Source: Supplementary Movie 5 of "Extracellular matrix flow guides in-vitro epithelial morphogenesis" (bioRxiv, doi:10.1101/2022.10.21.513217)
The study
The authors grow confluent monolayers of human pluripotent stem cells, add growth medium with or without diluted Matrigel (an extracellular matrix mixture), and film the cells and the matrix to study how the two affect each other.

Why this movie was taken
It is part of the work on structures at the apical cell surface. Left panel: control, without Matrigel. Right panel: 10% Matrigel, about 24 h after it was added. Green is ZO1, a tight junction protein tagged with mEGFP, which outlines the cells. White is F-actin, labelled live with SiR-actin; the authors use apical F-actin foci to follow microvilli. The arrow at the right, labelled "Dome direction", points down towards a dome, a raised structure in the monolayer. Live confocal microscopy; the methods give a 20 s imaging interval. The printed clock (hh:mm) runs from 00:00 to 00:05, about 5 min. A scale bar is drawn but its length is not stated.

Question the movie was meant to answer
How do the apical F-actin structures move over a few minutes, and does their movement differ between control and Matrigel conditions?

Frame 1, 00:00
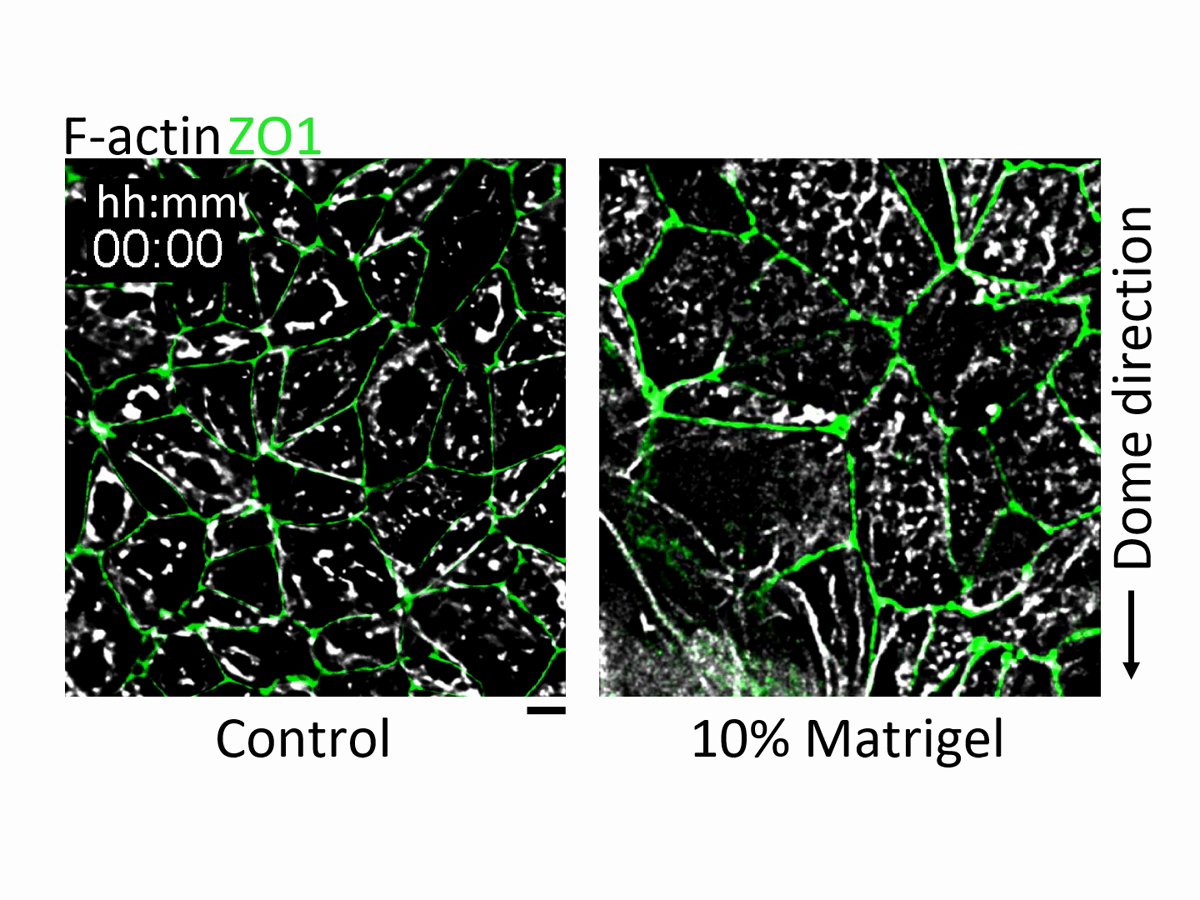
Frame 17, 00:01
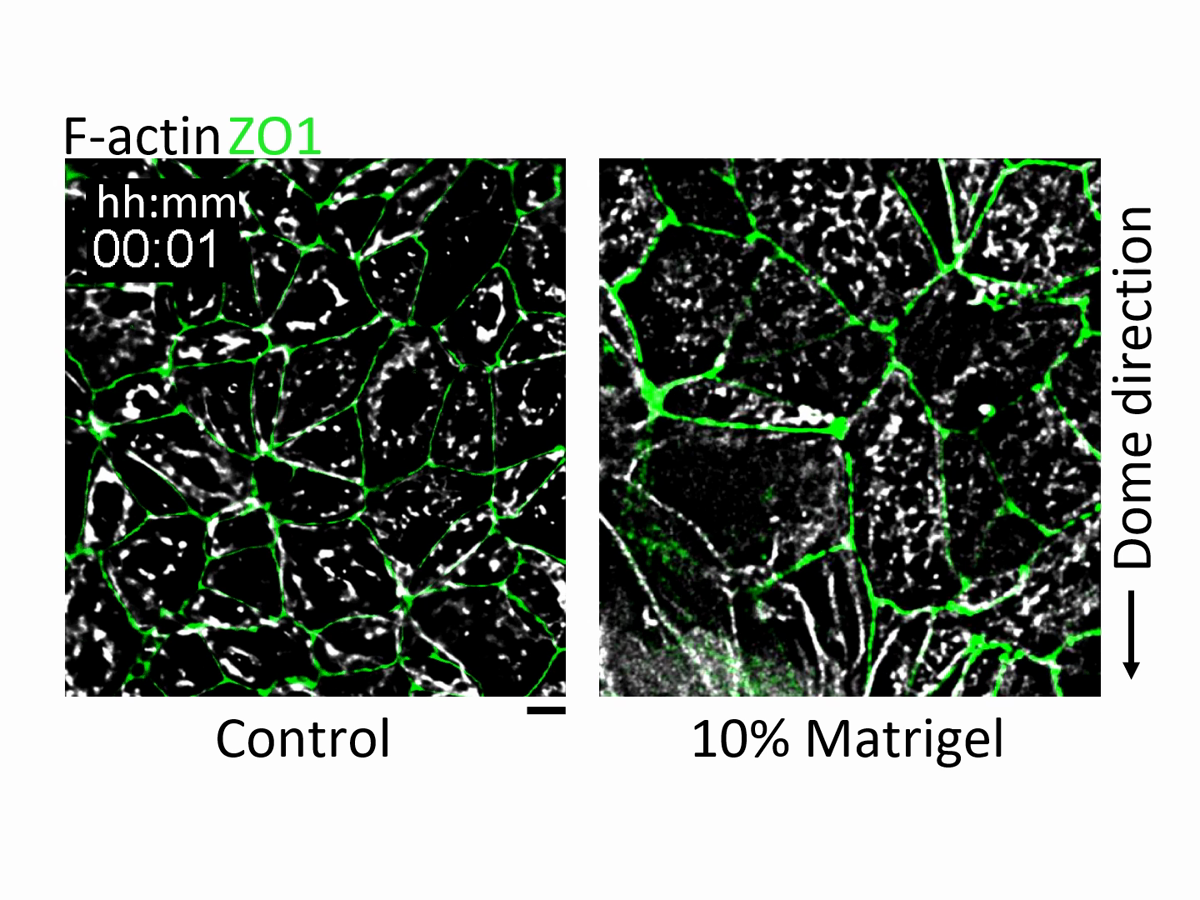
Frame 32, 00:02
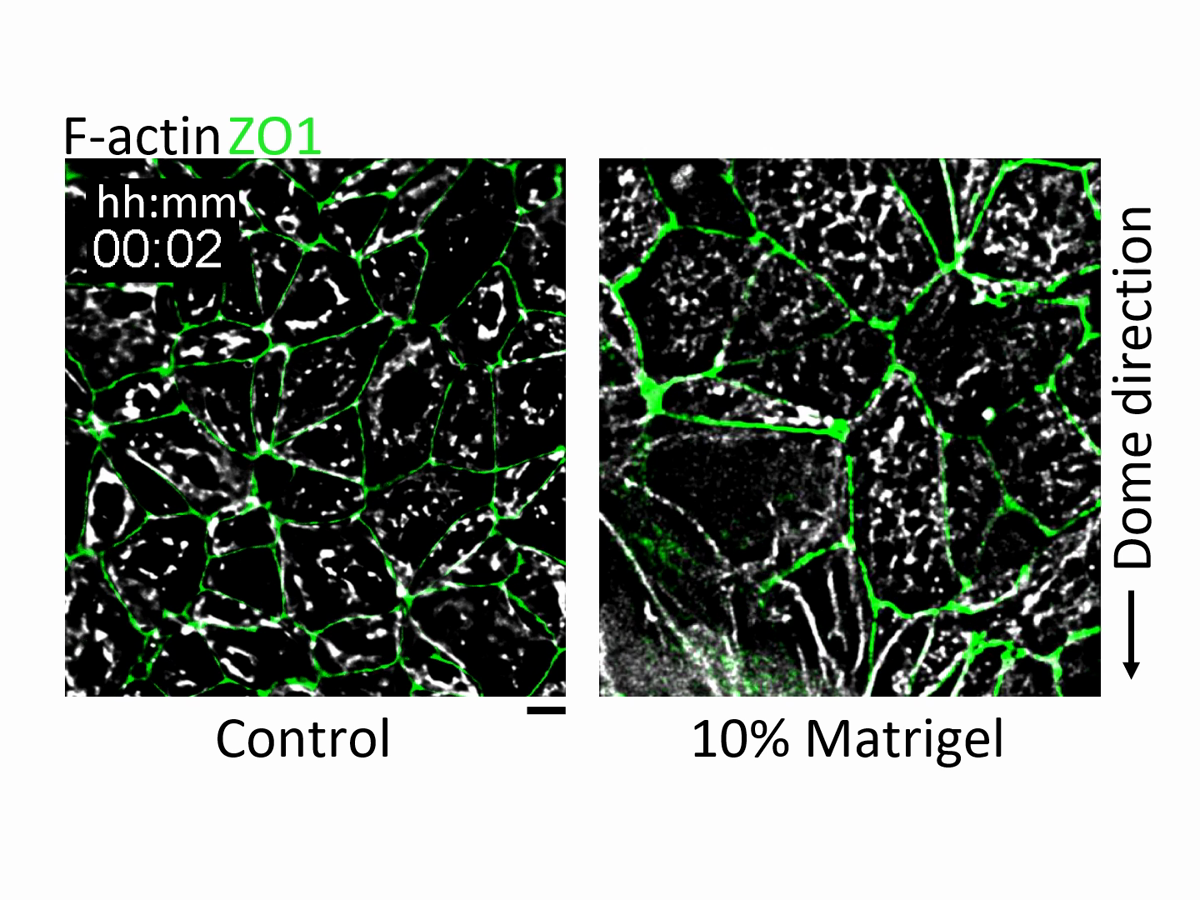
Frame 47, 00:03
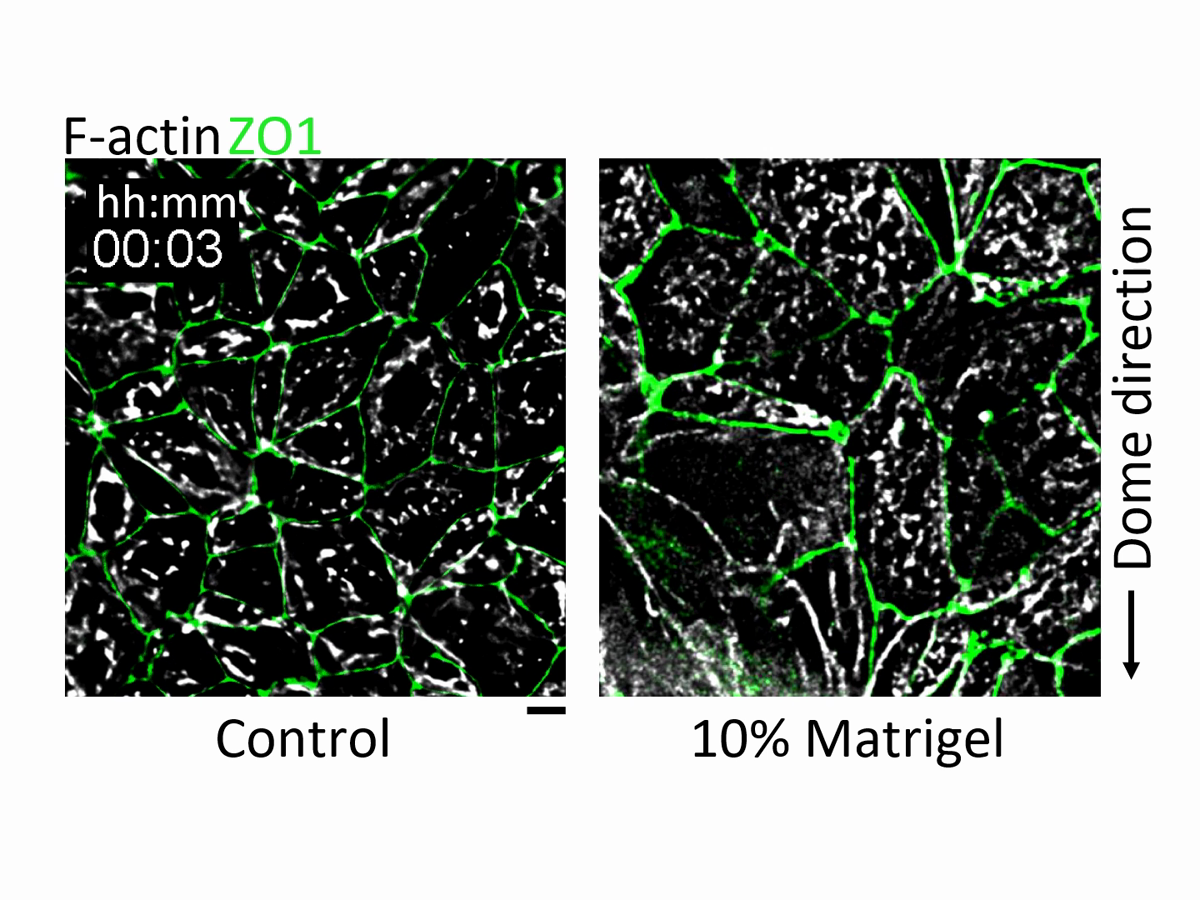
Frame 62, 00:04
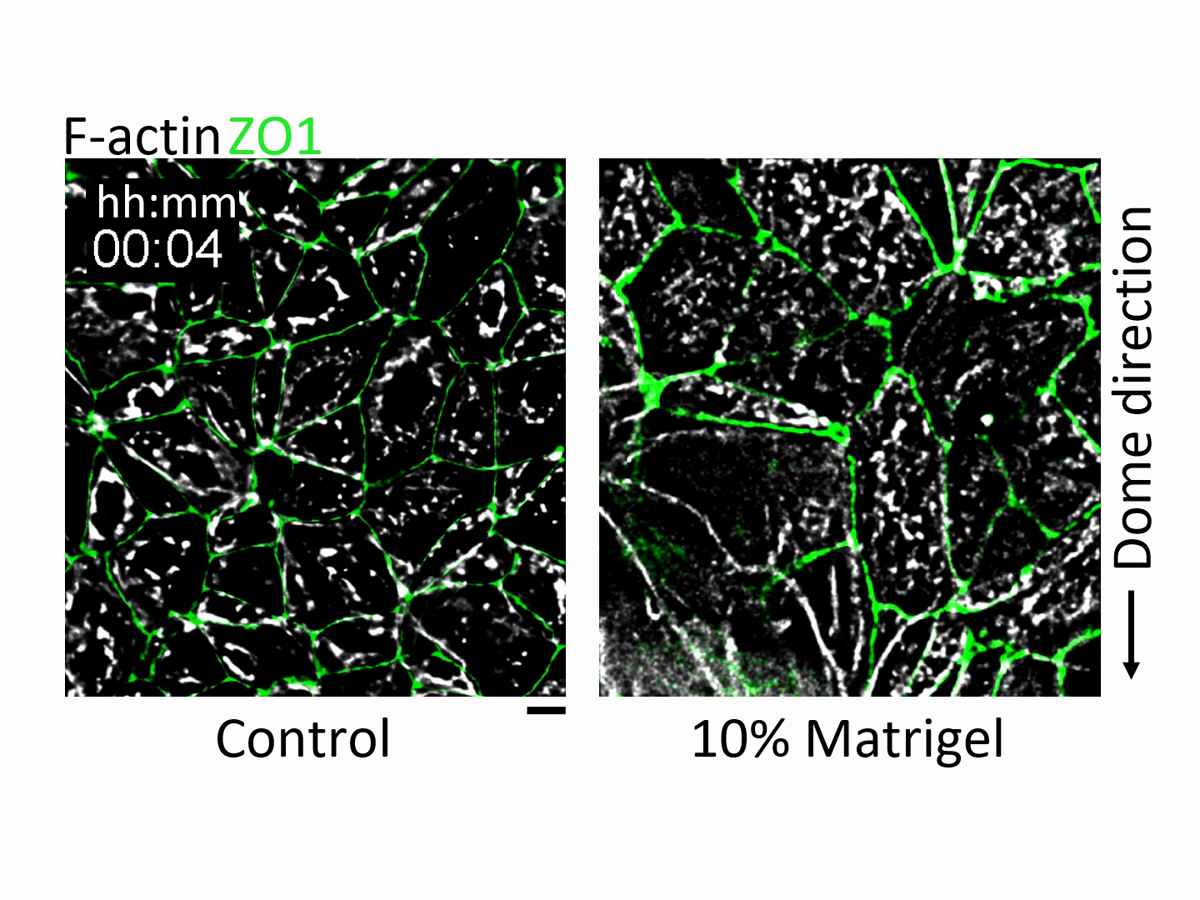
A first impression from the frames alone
Apical foci creep toward the dome faster than the tight junction belt of the same cell. Frames: foci in this cell move toward the dome in every interval, about a quarter of the drawn scale bar in total and roughly twice as far as its belts. The cells farthest from the dome show no such heading. Inference: the medial apical cortex may slip relative to the junctions, as a local flow directed by tension or curvature near the dome, or apical matrix may drag on the protrusions. A curved surface passing through focus could produce part of the shift. One cell is weak evidence for a gradient.

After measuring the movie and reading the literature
Surface actin moves dome-ward, mostly with its cell
In one cell near a dome, surface actin spots move dome-ward over five minutes, but about two thirds of that shift is matched by the cell's own borders, and a true sliding of the surface past the borders is not established.

Spots on an epithelial surface can move because the surface slides beneath its junctions, or because the whole cell moves. The first reader favoured sliding in one long cell near a dome. The tests that would separate these, z-stacks, other fields and myosin inhibition, could not be run; the movie is one field with six distinct images.

The motion is real. In this one cell, foci move dome-ward in 5 of 5 intervals, 10.0 px in total [9.0-11.4], about a quarter of the bar. Panel drift is excluded: foci of the top-right cell move the other way.

The comparison with the belts is weaker than stated. The belt is not one rigid body: the apex moves 11 px, the right upper vertex 20, the bottom 3-7 and the left side about zero. A belt map through 12 points gives 6.7 px at the foci, so the excess is 3.3 px [0.3-5.7] and the ratio 1.54 [1.06-2.32]. A planted slip is recovered. Inside the cell, foci move faster on the right than on the left, as the belts do. Most of the shift thus looks like translation and shear of the whole apical surface; passive carriage is inferred.

Is the remainder a dome-directed slip? Three of 8 regions show an excess above zero, but two of them lie far from the dome; four include zero and one is negative. In the central cell the sideways excess is as large as the dome-ward one. The two right neighbours also move dome-ward, 7-9 px, without excess. Against my reading, foci near the almost still left belt already move 9 px, and actin and ZO1 agree less well in Matrigel than in control (residual 5.0 versus 2.2 px). A small slip, a tilted surface crossing the focal plane or belt-map error all remain possible.

The far cells indeed lack a steady heading (0 of 3 in every interval), though 2 of 3 have a small net dome-ward shift. Outside the central strip, foci nearest the dome head dome-ward half the time (0.50, n=141), so there is no simple distance gradient.

The preprint shows this same cell in Fig. 6b against an image-fixed line, and reports dome-directed microvilli motion as a likely driver of matrix flow. In the passages read I found no belt reference. That belts match about two thirds of the motion here is a caution for one example cell and does not test the paper's 100 pooled foci. None of the other four movies shows actin. Cell-frame analysis of cortical flow is known elsewhere. The motion is published and the slip is not established, so the score is low.

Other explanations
1. Medial cortex or microvilli slip past the junctions (about 15%). FOR: the 3.3 px excess [0.3-5.7]; 9 px beside a nearly still left belt; weaker actin-ZO1 agreement in Matrigel. AGAINST: excess above zero in only 3 of 8 regions, two of them far from the dome, no rise toward the dome, equal sideways excess, absent in 1 of 5 intervals.
2. Tilted or curved surface crossing the focal plane, or z drift, as the source of the excess (about 15%). FOR: the lower left of the panel is out-of-focus dome slope; foci and ZO1 may lie at different heights. AGAINST: foci keep their identity between images (NCC about 0.7). Untested without a z-stack.
3. Error in the belt map from few points (about 5-10%): the lower limit of the excess is close to zero.
4. Matrix drag (under 5%): matrix is not labelled here; untested.
5. Stage drift as the whole cause: rejected. Top-right foci move -2.8 px while central foci move +10.0 px.

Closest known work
Nearest: the source preprint 10.1101/2022.10.21.513217 (opened). Same cell, same dome-ward foci motion; it lacks the belt reference. Left as new: only the measurement that the belts move 6.7 of 10.0 px in that cell, n=1. 
PMC6776615 (opened, passages): C. elegans embryo, myosin-driven medial cortical flow from cell contacts, with positions taken relative to the cell's centre of mass. Same kind of cell-frame analysis; differs in centripetal direction, speed (about 11 um/min), no microvilli or dome. 
PMC5783953 (abstract only): model of actomyosin flow, affine deformation at low stress. 
Klingner 2014 and Meenderink 2019, the paper's refs 18 and 19 (reference list only): cited there for microvilli motion; neither could be opened. 
The searches were few, and absence from them is weak evidence.

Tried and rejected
ZO1 box correlation in the cell interior: no belt there, discarded. ZO1 texture tracks on straight belts: aperture problem, 9-30 px on the right belt and hitting the search limit; vertices and belt ends preferred. Flood-fill mask failed at minute 1. Foci near the left belt, x 858-875: 4.4 px [-5, 13], too uncertain to test slip there. Paired windows: mean actin-minus-ZO1 dy about 0 in both panels (control 0.2, n=81; Matrigel 0.0, n=111), but median residual 2.2 versus 5.0 px; this goes against close carriage across the Matrigel field, although sparser belts in larger cells could also widen it. An earlier wording that most other cells lack a dome-ward heading was dropped: 4 of 7 other regions have a net shift above zero, 2 of them small.

